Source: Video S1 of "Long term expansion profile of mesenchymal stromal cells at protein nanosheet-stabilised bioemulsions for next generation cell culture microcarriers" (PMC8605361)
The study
The authors culture human bone marrow mesenchymal stromal cells on the surface of fluorinated oil (Novec 7500) droplets in growth medium, and compare this with solid microcarriers and flat culture plastic. The droplets are stabilised by a thin layer of poly(L-lysine) assembled with the surfactant PFBC, then coated with fibronectin.

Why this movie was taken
It belongs to the live imaging used to test passaging without enzymes. Droplets already carrying confluent cells were put in a well with freshly prepared, coated droplets. The images are greyscale transmitted light, a single panel, with no fluorescent marker. The large round objects are oil droplets. The methods give one image every 15 min over 20 h, played at 15 frames per second, but other parts of the paper give 5 h or 18 h; no clock or scale bar is visible.

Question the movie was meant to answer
What do the cells do, over hours, on droplets and where neighbouring droplets meet?

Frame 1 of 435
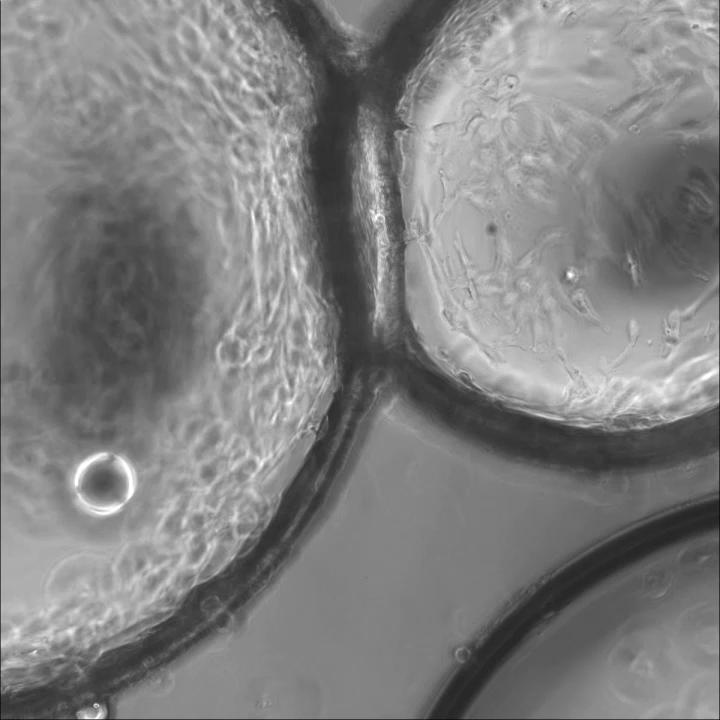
Human mesenchymal stromal cells are living here on the surface of oil droplets, which they can use as a substrate only because of the protein skin around the oil. Liquid oil cannot resist cell pulling, but poly(L-lysine)/PFBC nanosheets on this oil are known to be stiff and elastic, and stromal cells form focal adhesions and stress fibres on them (PMC11468436). Integrins can therefore grip the fibronectin coating, and actomyosin can build tension for spreading and crawling. The experiment asks whether cells will leave a crowded droplet and colonise a fresh one by migration, without trypsin.

The three droplets differ in how far they are occupied. The large left droplet carries a crowded, overlapping layer of cells, partly aligned along its edge, so it is probably one of the confluent donors; its layer is not complete, because a small smooth gap lies along the rim just below the contact. On its neighbour, elongated cells with thin processes lie separated by open surface, with denser material near the rim; this could be early colonisation or a partly retracted layer, and one frame cannot decide. The lower droplet is much emptier. It shows broad, blurred rounded outlines that could be cells at another depth and a thin grainy strip along its rim, so it may be freshly added but is not clearly cell-free.

Fibrous, cell-like material lines the junction between the first two droplets, a likely crossing point, though the dark refracting rims hide much of it. The gap between droplets holds few obvious spread cells, and no movement can be judged yet.

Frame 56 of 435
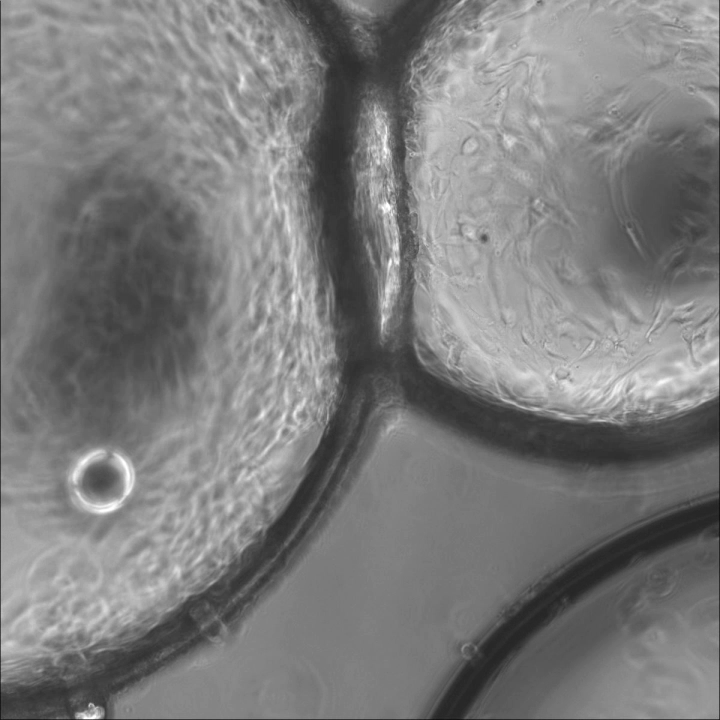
The stromal cells are crawling, rearranging and probably dividing on the right-hand droplet, so the nanosheet is bearing traction, probably through integrin-fibronectin adhesions and actomyosin. Spindle cells change position and shape from view to view, and long, curved cells now lie beside the droplet's dark centre. Near the upper contact, one body rounds up and becomes two compact bright bodies, which then stretch out and move apart along one line; farther down, a second bright pair appears and flattens. Rounding, doubling and respreading within a few successive images fits mitosis, although no chromosomes are visible, and it means that cells can multiply on this surface without arriving from elsewhere.

The layer and a small dark speck shift together toward the lower rim, then partly return, so the surface also rocks while individual cells crawl. The smooth strip beside the contact now carries some cell texture, so cells may be spreading into open surface, though a small focus change could contribute. On the crowded droplet, a rounded cluster near the contact loses its outline as the layer reorganises.

Between the droplets, the cell-like material becomes more clearly drawn into strands running along the contact. Tension and mutual alignment could do this, but no cell can be followed across. On the lower droplet, thin crescents slide along the inside of the rim and the blurred outlines change shape, as flat cells seen nearly edge-on would.

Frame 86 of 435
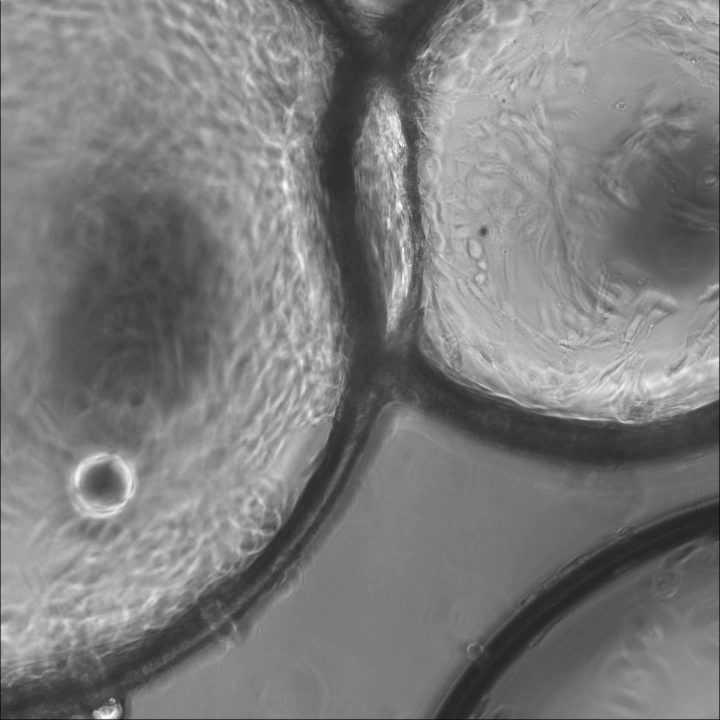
The stromal cells keep remodelling the junction, where the cell-like material broadens from a narrow band into a lens while its strands stay aligned along the contact. Cells moving in, sliding over one another or tilting into view could all widen it. Matrix secretion may contribute but cannot be seen here. The contact bows slightly toward the right-hand droplet, whose dark speck barely moves over this interval, so the droplets may be deforming locally rather than drifting together. Cell tension pulling on the nanosheets could do this.

On the right-hand droplet, the long curved cells beside the dark centre progressively lose their extended shape and become a shorter, thicker group, consistent with tail retraction during crawling. Farther down, elongated cells now lie in more parallel arrays, probably through contact guidance between neighbours. A few rounded bodies appear near the speck, but division, detachment and transient rounding cannot be told apart. On the crowded droplet, the smooth gap below the contact is open, with rounded cells at its lower end.

No cell can be followed crossing between droplets. The lower droplet does hold spread cells: a thin, elongated one hugs the inside of its rim and a second emerges at the edge of the view, though their origin is out of sight.

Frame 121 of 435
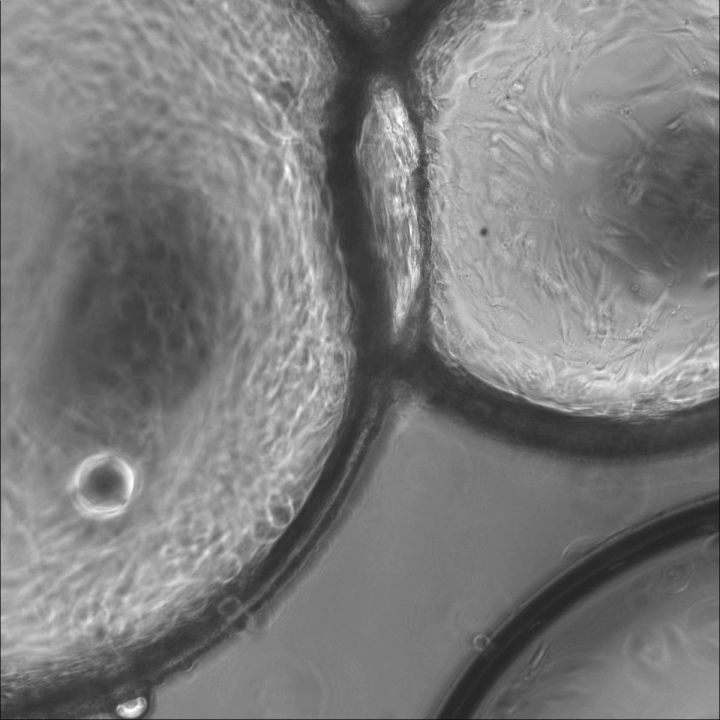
A cell on the right-hand droplet goes through a brief rounding episode while its neighbours keep crawling. As the earlier oval bodies near the speck fade, a compact, highly refractile body appears on the open surface nearby, becomes lobed or doubled, and flattens out of view. This sequence fits mitotic rounding, division and respreading, but blebbing or cell death remains possible because no daughters can be followed. Elsewhere, spindle cells rearrange and the curved strands near the contact loosen.

The junction keeps its lens shape and aligned strands, yet shifts toward the right-hand droplet with little further widening, as adhesive or contractile forces might cause. The speck and the surrounding cell layer hold almost still, so the surface rocking seen earlier has paused.

On the crowded droplet, thin aligned cells extend across the smooth gap below the contact and largely bridge it, so this gap can be recovered by spreading.

On the lower droplet, the thin cell that lay along the inside of the rim swings away from it and comes to lie across the surface as a distinct spindle, with broad, flat processes of neighbours beside it. It can be followed from image to image, so it is a crawling, adherent cell and not a focus effect. Where it came from is unseen.

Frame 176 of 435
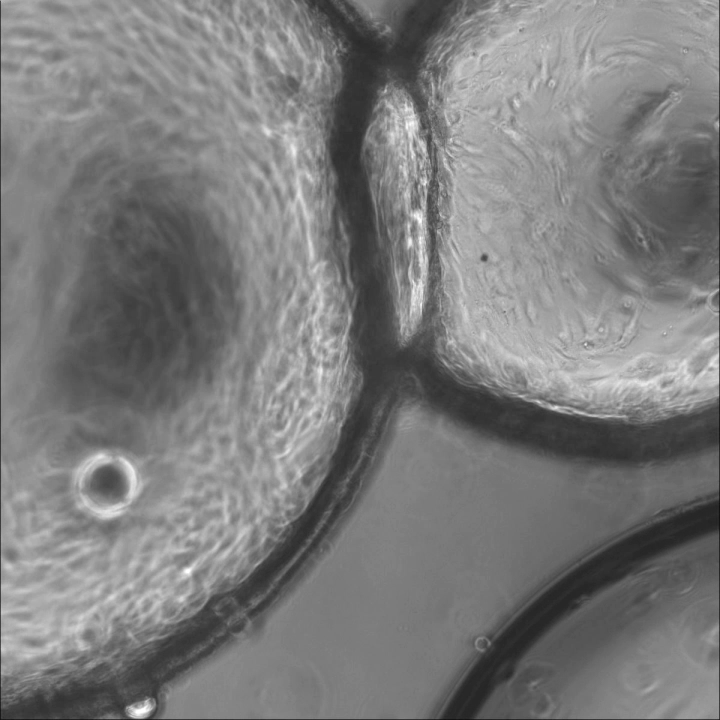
The stromal cells on the right-hand droplet are reorganising from scattered spindles into curved, denser arrays around its dark centre, where thick, folded-looking material emerges late in the interval. The lower surface loses much of its parallel array and looks more open, while cells bunch at the nearby rim. The whole visible layer, speck included, drifts steadily toward the lower rim while the rim barely moves, so the surface is turning or the cell sheet is sliding over it. Part of the rearrangement is therefore cells being carried, while contractile cells pulling on one another and on the nanosheet could gather the folds. Near the upper rim, a cell brightens, becomes a pair and respreads, another probable division.

At the junction, the strands stay aligned and become more continuous along the side facing the right-hand droplet, whose bumpy margin smooths, as tension would do. No cell can be followed across.

On the lower droplet, the spindle and its neighbour flatten into a broad, fan-shaped cell area with a curved front, and another cell works along the inside of the rim. Late in the interval the fan gives way to more rounded outlines, as crawling cells that retract and respread would show. Cells are adherent and motile there, though few.

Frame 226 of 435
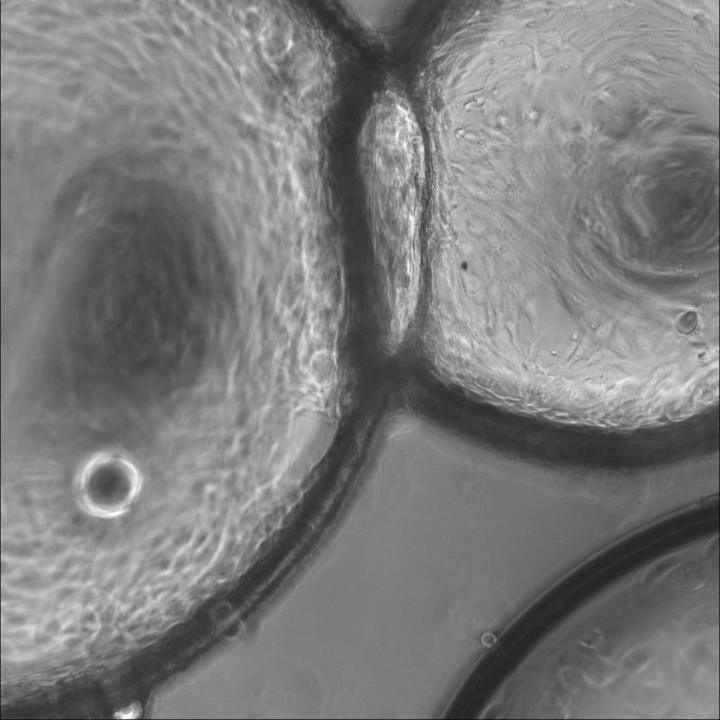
The crowded droplet's cell layer loses its continuity again beside the lower end of the contact. The gap that thin cells had bridged reopens early in the interval as a smooth patch, and cells gather into a dense, sharp edge above it while it enlarges along the rim. This fits a tense sheet peeling back under actomyosin pull. In related cultures, stromal cells can fold and fracture poly(L-lysine) nanosheets, leaving gaps in dense layers (PMC11468436), but these frames cannot tell nanosheet failure from cells simply letting go. No cells are seen leaving through the gap.

On the right-hand droplet, folds gather into concentric arcs around the dark centre, consistent with a contracting, swirling layer. The speck and the surrounding cells move together toward the contact, so part of this is the surface or sheet shifting. Near the contact, cells round up, become doublets and stretch apart, so division is probably adding cells here. Spindle and branched cells now occupy the lower area that had opened, through crawling or that shift.

The junction also moves back toward the crowded droplet, reversing its earlier drift, while its strands remain aligned. On the lower droplet, a small bright cell moves inward from the rim, rounds up and puts out processes, and branched cells join it; cell texture rises from about two fifths to three fifths of the visible inner surface, so this droplet is being occupied.

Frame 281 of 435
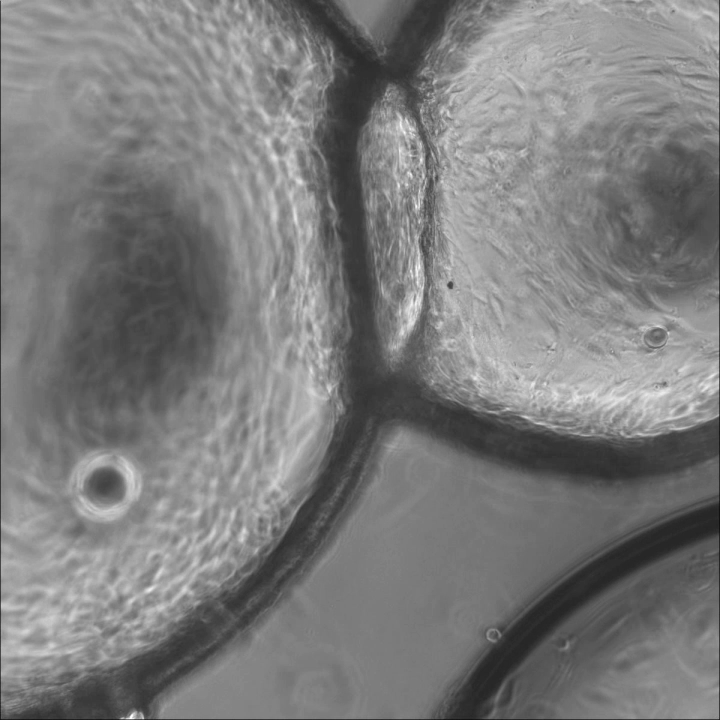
The cell layer on the right-hand droplet is drifting toward the lower rim and the contact as its folds come apart. The concentric arcs break up into a diffuse, dense patch, so my reading of steady, swirling contraction now looks too strong; relaxation, cell rearrangement or a change in viewing depth could each explain it. The speck and a rounded body travel together, and the body, nearer the dark centre, moves farther toward the contact. Slow droplet rolling would give this pattern, as would a sliding cell sheet. Early in the interval another cell near the contact rounds up, becomes a doublet and fades, probably a division. Meanwhile, spindle cells line up in parallel below the centre, and the branched cells nearer the rim become shorter or fade.

At the junction, the lens fills out toward its lower end and its margin facing the right-hand droplet roughens, so cells or matrix may be accumulating there, though no crossing is seen.

On the crowded droplet, the bare patch extends modestly along the rim without closing, suggesting that tension still outweighs respreading. On the lower droplet, the branched cells spread apart, one rounding and then flattening, while long cells align along the inside of the rim. Cell texture keeps increasing there, to about seven tenths of the visible inner surface.

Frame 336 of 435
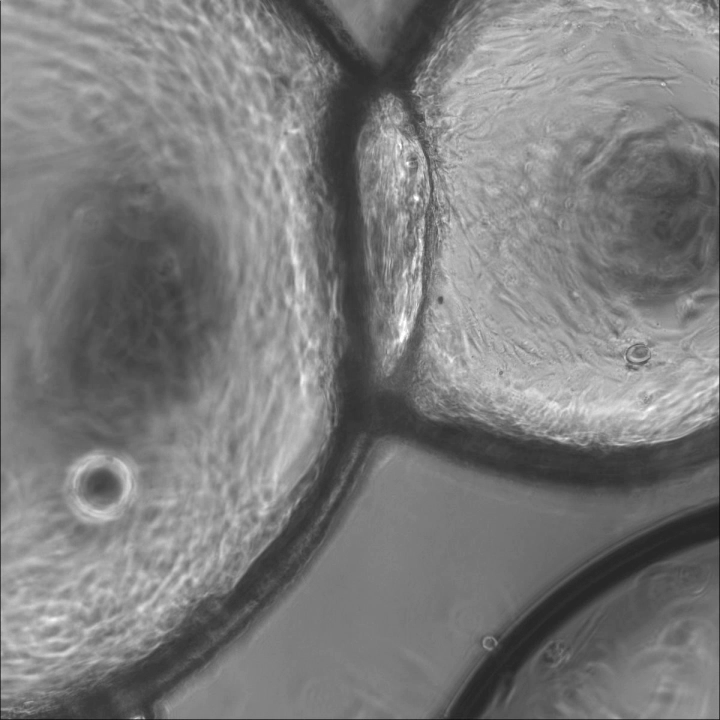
The stromal cells on the right-hand droplet gather again around its dark centre, where the diffuse patch resolves into sharper concentric folds. Repeated loosening and refolding fits a layer whose actomyosin tension rises and falls better than one-way contraction, although a changing viewing depth could contribute. Between the centre and the contact, spindle cells form a denser, parallel array pointing toward the folds, as shared tension and contact guidance would produce. In the open area near the contact, a cluster of bright rounded bodies appears, with a further pair beside it, then they flatten into thin cells within a few images; one or more divisions are the likeliest cause.

The right-hand droplet and the junction also slip along the crowded droplet toward the lower one, while the refractile body on the crowded droplet barely moves. The cell layer, speck and rounded body travel about two to three times as far as the droplet's own rim, so slipping explains only part of their motion and the surface must also be rolling or the sheet sliding.

The junction's roughened margin becomes a smoother bow, consistent with renewed tension, and small bright bodies appear inside, possibly rounded cells or debris. The bare patch persists. No cell crosses visibly between these droplets. On the lower droplet, a small refractile cell attached by strands spreads into a broad, lobed cell, so adhesion and spreading there are now plain.

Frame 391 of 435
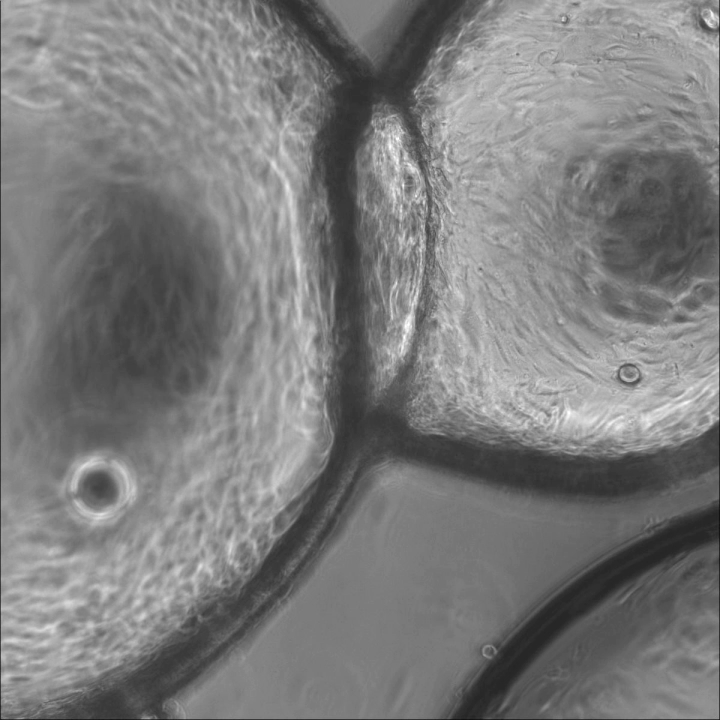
The stromal cells on the right-hand droplet gather more compactly around its dark centre, where the concentric folds break up and a thicker, knotted mass with a clearer edge takes their place. By the end, strands and small gaps fringe its lower side, while long spindle cells stay curved around it. This suggests a contractile cell layer pulled into a condensed patch that neighbouring cells remain tethered to, though a change in viewing depth could sharpen the edge.

The droplet keeps slipping along its crowded neighbour, but its cells outrun it. The rounded body moves about twice as far as the rim, and cells beside the contact move about four times as far, all toward the lower rim. The cells near the contact travel faster than those near the dark centre, which a sheet flowing over the droplet explains at least as well as rigid rolling.

The speck fades into cell texture beside the contact. The junction's strands become less straight, perhaps as tension eases, while the lens lengthens. On the crowded droplet, lacy strands reach the rim beside the bare patch, which narrows, hinting at partial respreading. No cell crosses visibly. On the lower droplet, a long spindle cell lies along the inside of the rim and denser, overlapping cells fill the surface behind it, about four fifths of which now carries texture.

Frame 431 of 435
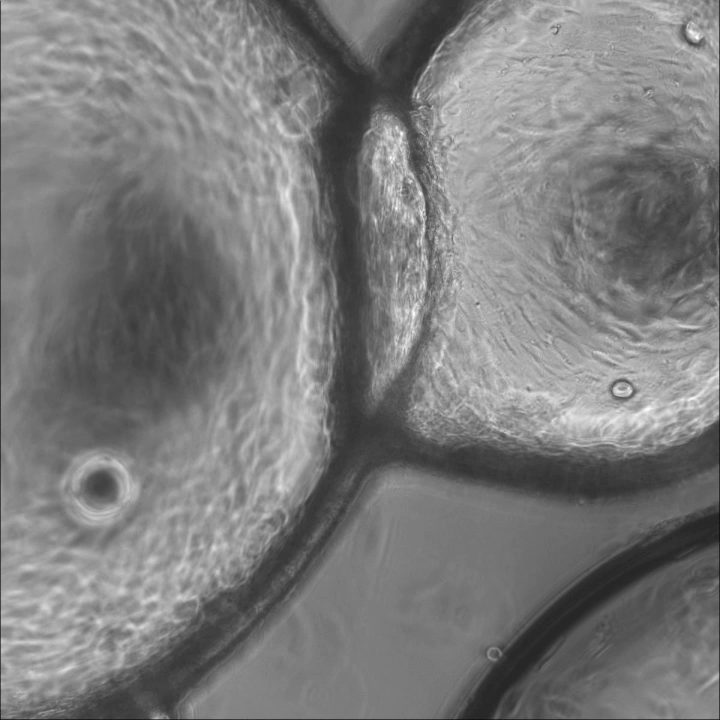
The stromal cells on the right-hand droplet loosen the knotted mass around the dark centre while staying aligned around it. First the mass loses its sharp edge, then the gaps along its lower side stretch into folds and fade, leaving a diffuse patch flanked by long, parallel spindle cells. This probably reflects another fall in local tension and renewed spreading, so the mass was not a stable condensate, although viewing depth also seems to change.

The layer keeps moving toward the lower rim, and the rounded body goes with it and also nears the contact, while the droplet's outline has almost stopped. Surface motion therefore continues without the droplet slipping, which again favours rolling or a sliding sheet.

The junction keeps its lens, with finer strands and a notched margin, so it remains under uneven load. On the crowded droplet, faint cell texture reaches into the bare patch, but a narrow smooth strip remains along the rim, so closure is incomplete.

The lower droplet ends with spread, elongated and overlapping cells over about three quarters of its visible inner surface, no longer increasing. It is occupied, but no crossing from another droplet is visible, so where these cells came from remains unproven here.

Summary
Human mesenchymal stromal cells live on oil droplets by gripping the fibronectin-coated protein nanosheet, which is known to be stiff and to support focal adhesions and stress fibres (PMC11468436). The file holds 87 distinct images, each shown for five frames; at the stated 15 min per image that is about 21.5 h, close to the stated 20 h, but no clock confirms it.

At frame 1, one droplet carries a crowded layer, its neighbour has scattered spindle cells, and the lower droplet is nearly bare. The neighbour's cells crawl, probably divide (pairs near frames 16, 31, 106, 161, 221, 246 and 311), and form dense aligned arrays by frames 226–431. They fold and loosen repeatedly around its dark centre. The contact material widens into a lens of aligned strands mostly by frame 136, then mainly lengthens. From frame 121 the neighbour's layer sweeps toward its lower rim.

A gap in the crowded layer is open at frame 1, bridged by thin cells around frames 111–161, reopens by about frame 181 and only partly closes by frame 431.

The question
On droplets, the cells crawl, change shape, align, probably multiply, and cover open surface. The clearest gain is on the lower droplet. Thin cells move along its rim before frame 86, one swings off as a spindle by frame 121, others round up and respread (frames 181–226 and 281–336), and cell texture over its visible inner surface rises from about two fifths to about three quarters. Sharper focus may add a little, but individual cells can be followed.

Where the two droplets meet, cell-like strands persist and occupy a growing lens (frames 1, 86, 336 and 431), consistent with a shared, tension-bearing cell bridge.

Transfer is not shown. No cell can be followed across, the dark rims hide the route, and the neighbour already carried cells at frame 1. Its added cover could come from crossing, spreading, division or surface motion. The lower droplet touches no other droplet within view, so its cells entered from hidden parts of its surface, and whether they came from another droplet is unknown.

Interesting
First, the contact lens grows from frame 1 to frame 431: it nearly doubles in width, then lengthens by roughly a third overall. Cells may zip the droplets together, as in aggregate compaction. I am fairly sure of the growth, but not of the cause, since tilt or settling could contribute. Blebbistatin and cell-free droplets, with 3D imaging of actin and fibronectin, would test this.

Second, cell layers fold and open. The neighbour's layer folds and loosens (frames 226, 336, 391 and 431), and the crowded layer opens, is bridged and reopens. In related cultures, stromal cells fold and fracture weaker poly(L-lysine) nanosheets, leaving gaps, and blebbistatin prevents the disruption (PMC11468436). In the companion movie, a whole layer draws back behind a free edge beside a dark, folded patch, leaving smooth surface, although surface motion may contribute there too. Fluctuating contractility is therefore plausible here, with nanosheet failure possible. Confidence is moderate for the gap and low to moderate for the folds, because viewing depth changes. Confocal stacks with labelled actin and poly(L-lysine), before and after Rho-kinase inhibition, could separate these.

Third, the neighbour's cell layer moves about a quarter of a droplet diameter from frame 121 to frame 431, while its lower rim moves less than a tenth; the crowded droplet's layer shows no such drift. Cell traction may roll the droplet or slide the sheet over it. Confidence is high for the relative motion and low for the mechanism. Beads bound to the nanosheet, tracked alongside labelled nuclei, would distinguish rolling from sliding.

